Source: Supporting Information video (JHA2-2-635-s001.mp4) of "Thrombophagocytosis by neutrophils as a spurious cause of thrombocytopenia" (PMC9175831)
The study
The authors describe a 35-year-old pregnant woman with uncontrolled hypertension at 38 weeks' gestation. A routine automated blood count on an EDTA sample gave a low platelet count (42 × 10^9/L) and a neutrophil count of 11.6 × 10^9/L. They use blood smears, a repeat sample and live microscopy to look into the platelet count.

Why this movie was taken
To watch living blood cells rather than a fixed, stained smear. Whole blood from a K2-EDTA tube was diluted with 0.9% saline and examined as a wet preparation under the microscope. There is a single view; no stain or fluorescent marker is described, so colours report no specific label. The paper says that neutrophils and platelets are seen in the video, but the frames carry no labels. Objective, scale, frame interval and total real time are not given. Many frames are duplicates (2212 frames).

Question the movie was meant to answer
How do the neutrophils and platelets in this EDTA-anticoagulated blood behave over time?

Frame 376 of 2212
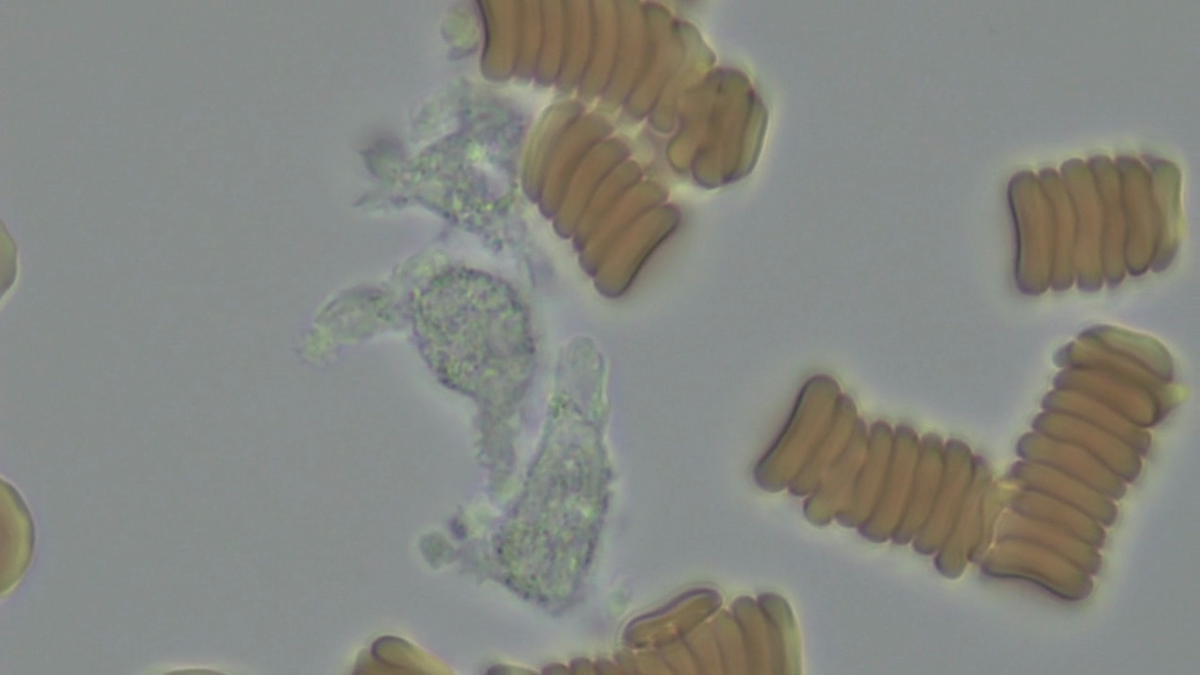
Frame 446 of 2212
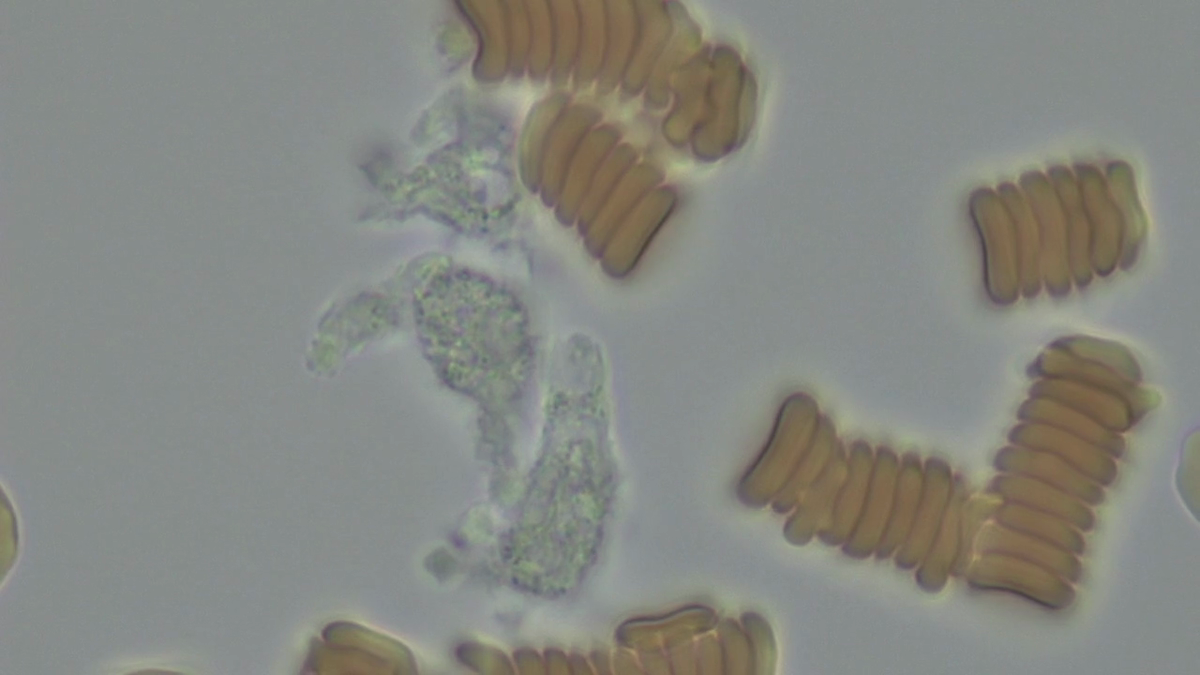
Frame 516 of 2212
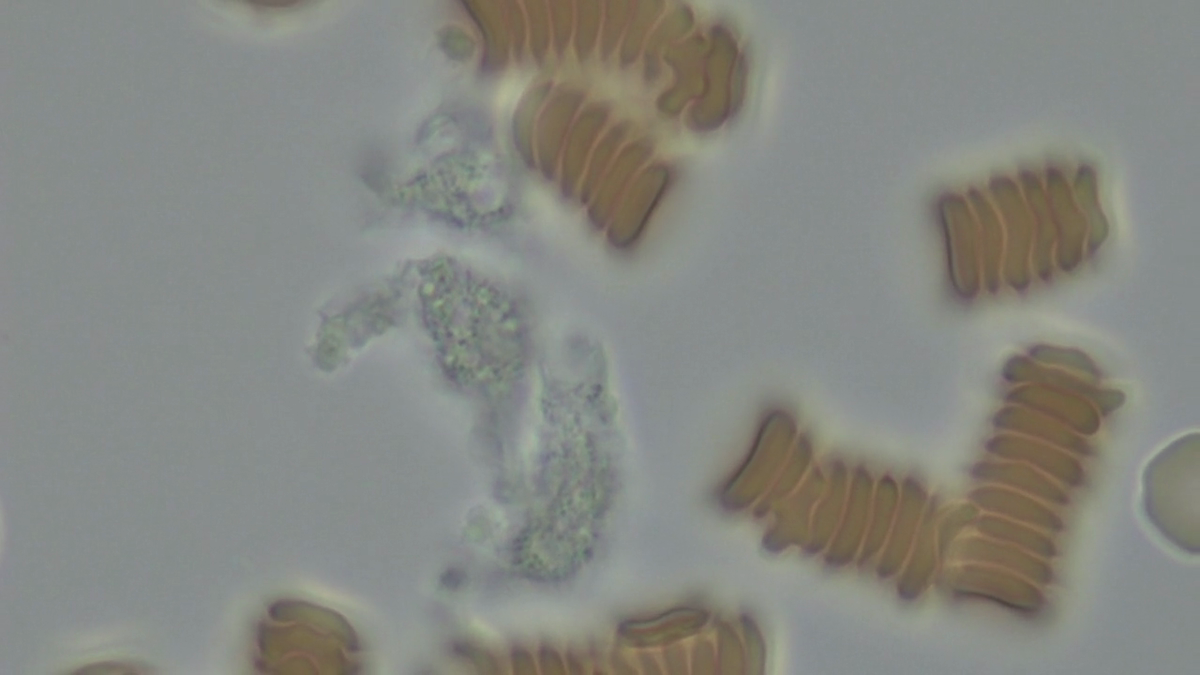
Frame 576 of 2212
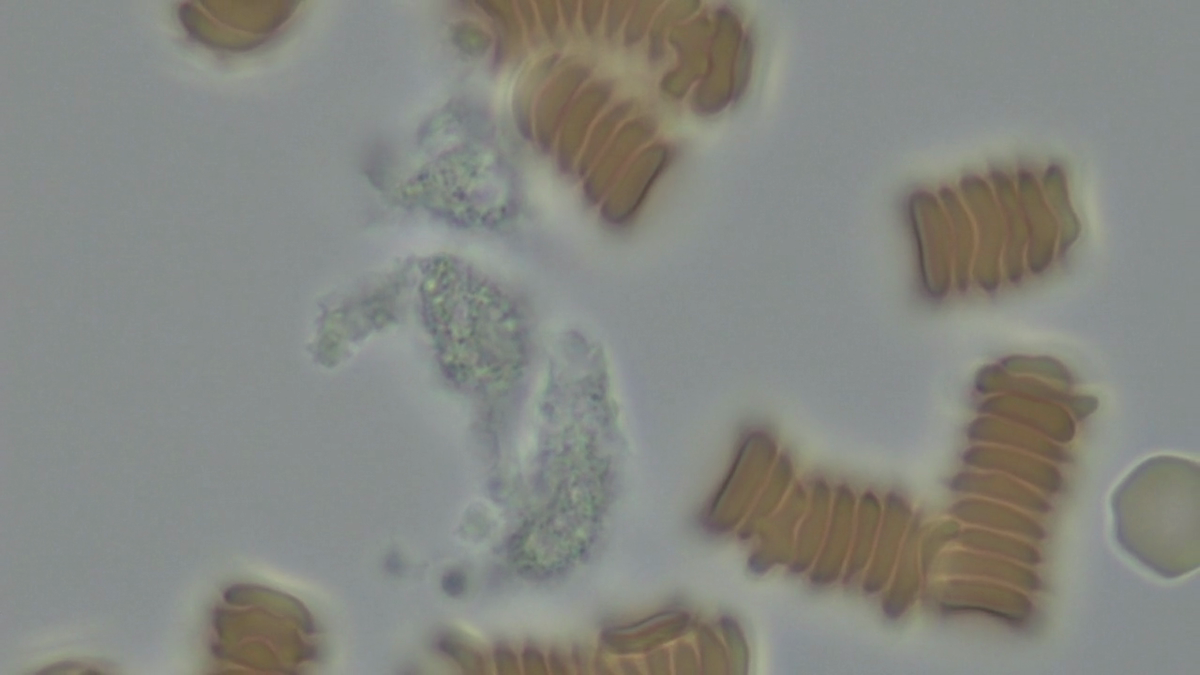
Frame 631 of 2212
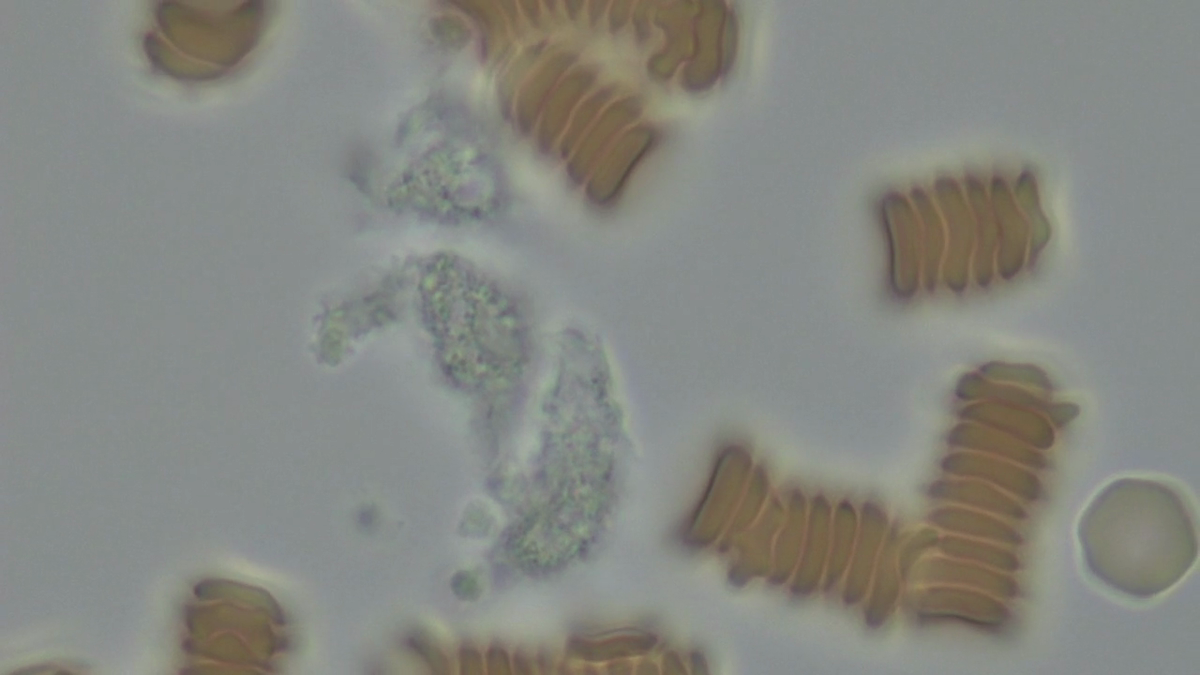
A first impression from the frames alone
Possible hidden exchange: the probable platelet that vanishes at the neutrophil's rear may not be the one that emerges. Seen: the free body approaches slowly, moving downstream and away from the chain axis (1-376). It is hard to follow at about 443-516, and a compact body is next visible beside the attached one on the far side (569-576). By rough estimate from the sheets, it covers the hidden gap about two to three times faster per frame than before or after. Another dark body, first a blur at about 758-771, then stays behind the rear, close to where the incoming body was last clear (376), and later moves with the cell. Inference: flow deflected and sped up around an obstacle could explain one continuous path. The incoming body could instead have been retained out of focus while an attached one was released. My note that the free platelet passed uncaptured is therefore less secure than stated.

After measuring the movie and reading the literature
Drifting platelet slips past the neutrophil, swap unlikely
In this single event, a small free body, probably a platelet, that seemed in still frames to vanish behind a white blood cell can be followed past it apart from one short, faint stretch, and nothing indicates that it was caught and a different one let go.

The first reader wondered whether a small free body, probably a platelet, was caught unseen at the rear of the lower neutrophil while an attached one was let go. The decisive test, an unbroken track, comes close but is not fully met. What remains is one event in one movie, with a short faint stretch and nothing pointing to a swap.

The body drifts towards the rear of the neutrophil carrying a thin filament, enters the channel between the cell and a stack of red cells, and crosses it in view, first as a bright spot at 405-425 and then as a grey, blurring one at 433-477. It is faint at about 481-505 and visible again from 509, just below the attached body. A kymograph along its path shows a single trace from 253 to about 760. The hidden stretch is thus seven kept images rather than the 130 or so file frames suggested by the stills. In single frames there the signal is mostly no better than background or is mixed with the stack's edge, and it is also marginal at 477 and 513-525. Pooled along the path joining 477 to 509, however, it ranks second of 29 time-shifted paths, behind only a shift of four frames.

The speed argument weakens too. The body moves fastest, 1.7-2.1 px per frame, at 377-441, while visible. Across the weak stretch it covers about 1.1 px per frame, near the values just before (0.9) and after (1.2); noisier end points give 1.8. Squeezed flow may explain the fast phase, but this was not tested.

Focus explains the fading: sharpness of the neutrophil and the upper red-cell stack falls by about half, and a bright halo covers the path. The visible attached body stays throughout 433-537, so it was not released. No residue remains where the free body was last clear, though a known out-of-focus spot is also lost there, so absence proves little.

The later dark body emerges from blur at about 673-689 and darkens steadily. It does not drift with nearby red cells, yet it moves further than the cell's texture, so it is not shown to be rigidly attached. A spot was already under the rear by 245, before the free body arrived; whether it is the same object is undecided, as neither is resolved at about 445-660.

The paper reports engulfment of satellite platelets, not this passage; the related reports opened concern stained smears. The reader's earlier note, that the free body passed uncaptured, is still the best account. Platelet identity and depth remain untested.

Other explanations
(a) Hidden exchange within 481-505: about 3%. Needs capture and release within 7 images at the same place and direction. The visible attached body does not leave and the kymograph shows no second branch, but an unseen attached body cannot be excluded. (b) Exchange at 393-405, when the bright free body overlaps the pre-existing dark spot: about 3%. Against: bright body and dark spot lie side by side at 397-405 and the bright one continues left; the spot left behind is faint. (c) Late body is a different body that came in from outside the focal plane after 445: about 40-45%; it needs no exchange. (d) Flow squeezed between cell and stack explains the fast phase at 377-441: plausible, about 65%, not tested; my channel-width measurement failed and no flow model was fitted. Reference stacks drift at 0-0.6 px/frame.

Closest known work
Nearest: PMC9175831 (opened), same movie; reports satellitism and engulfment; does not mention this passing body. PMC12067165 (opened): 161 of 200 neutrophils contained platelets, stained smears, no live imaging. PMC13691258 (opened): EDTA-dependent platelet phagocytosis on smears, gone in citrate; no live imaging. PMC11958819 (opened at keyword passages): satellitism and phagocytosis on smears. PMC12155310 (not opened): satellitism case. Four searches gave no paper on exchange of satellite platelets. What is left as new: nothing; a free body drifting past a cell is ordinary.

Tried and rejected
Template tracking in forward and backward pieces: the forward piece drifts after about 485 and the backward piece runs onto the stack edge at about 501; these ends are not used as proof. Single-frame detection did not beat the darkest null box at 413-429, 477, 485, 489, 513 and 517. Following the pre-316 spot to the late body failed at about 445-660. Static-residue test at the last clear positions found no dark residue, but lacks sensitivity. Channel width: automatic cell edge followed the red-cell edge, discarded. Body-to-rear gap: search limit reached from 1141, discarded. Duplicate check: no exact duplicates among kept frames 413-561; the decoded file keeps every fourth frame. No flow model was fitted; labels and z-stacks are not available.

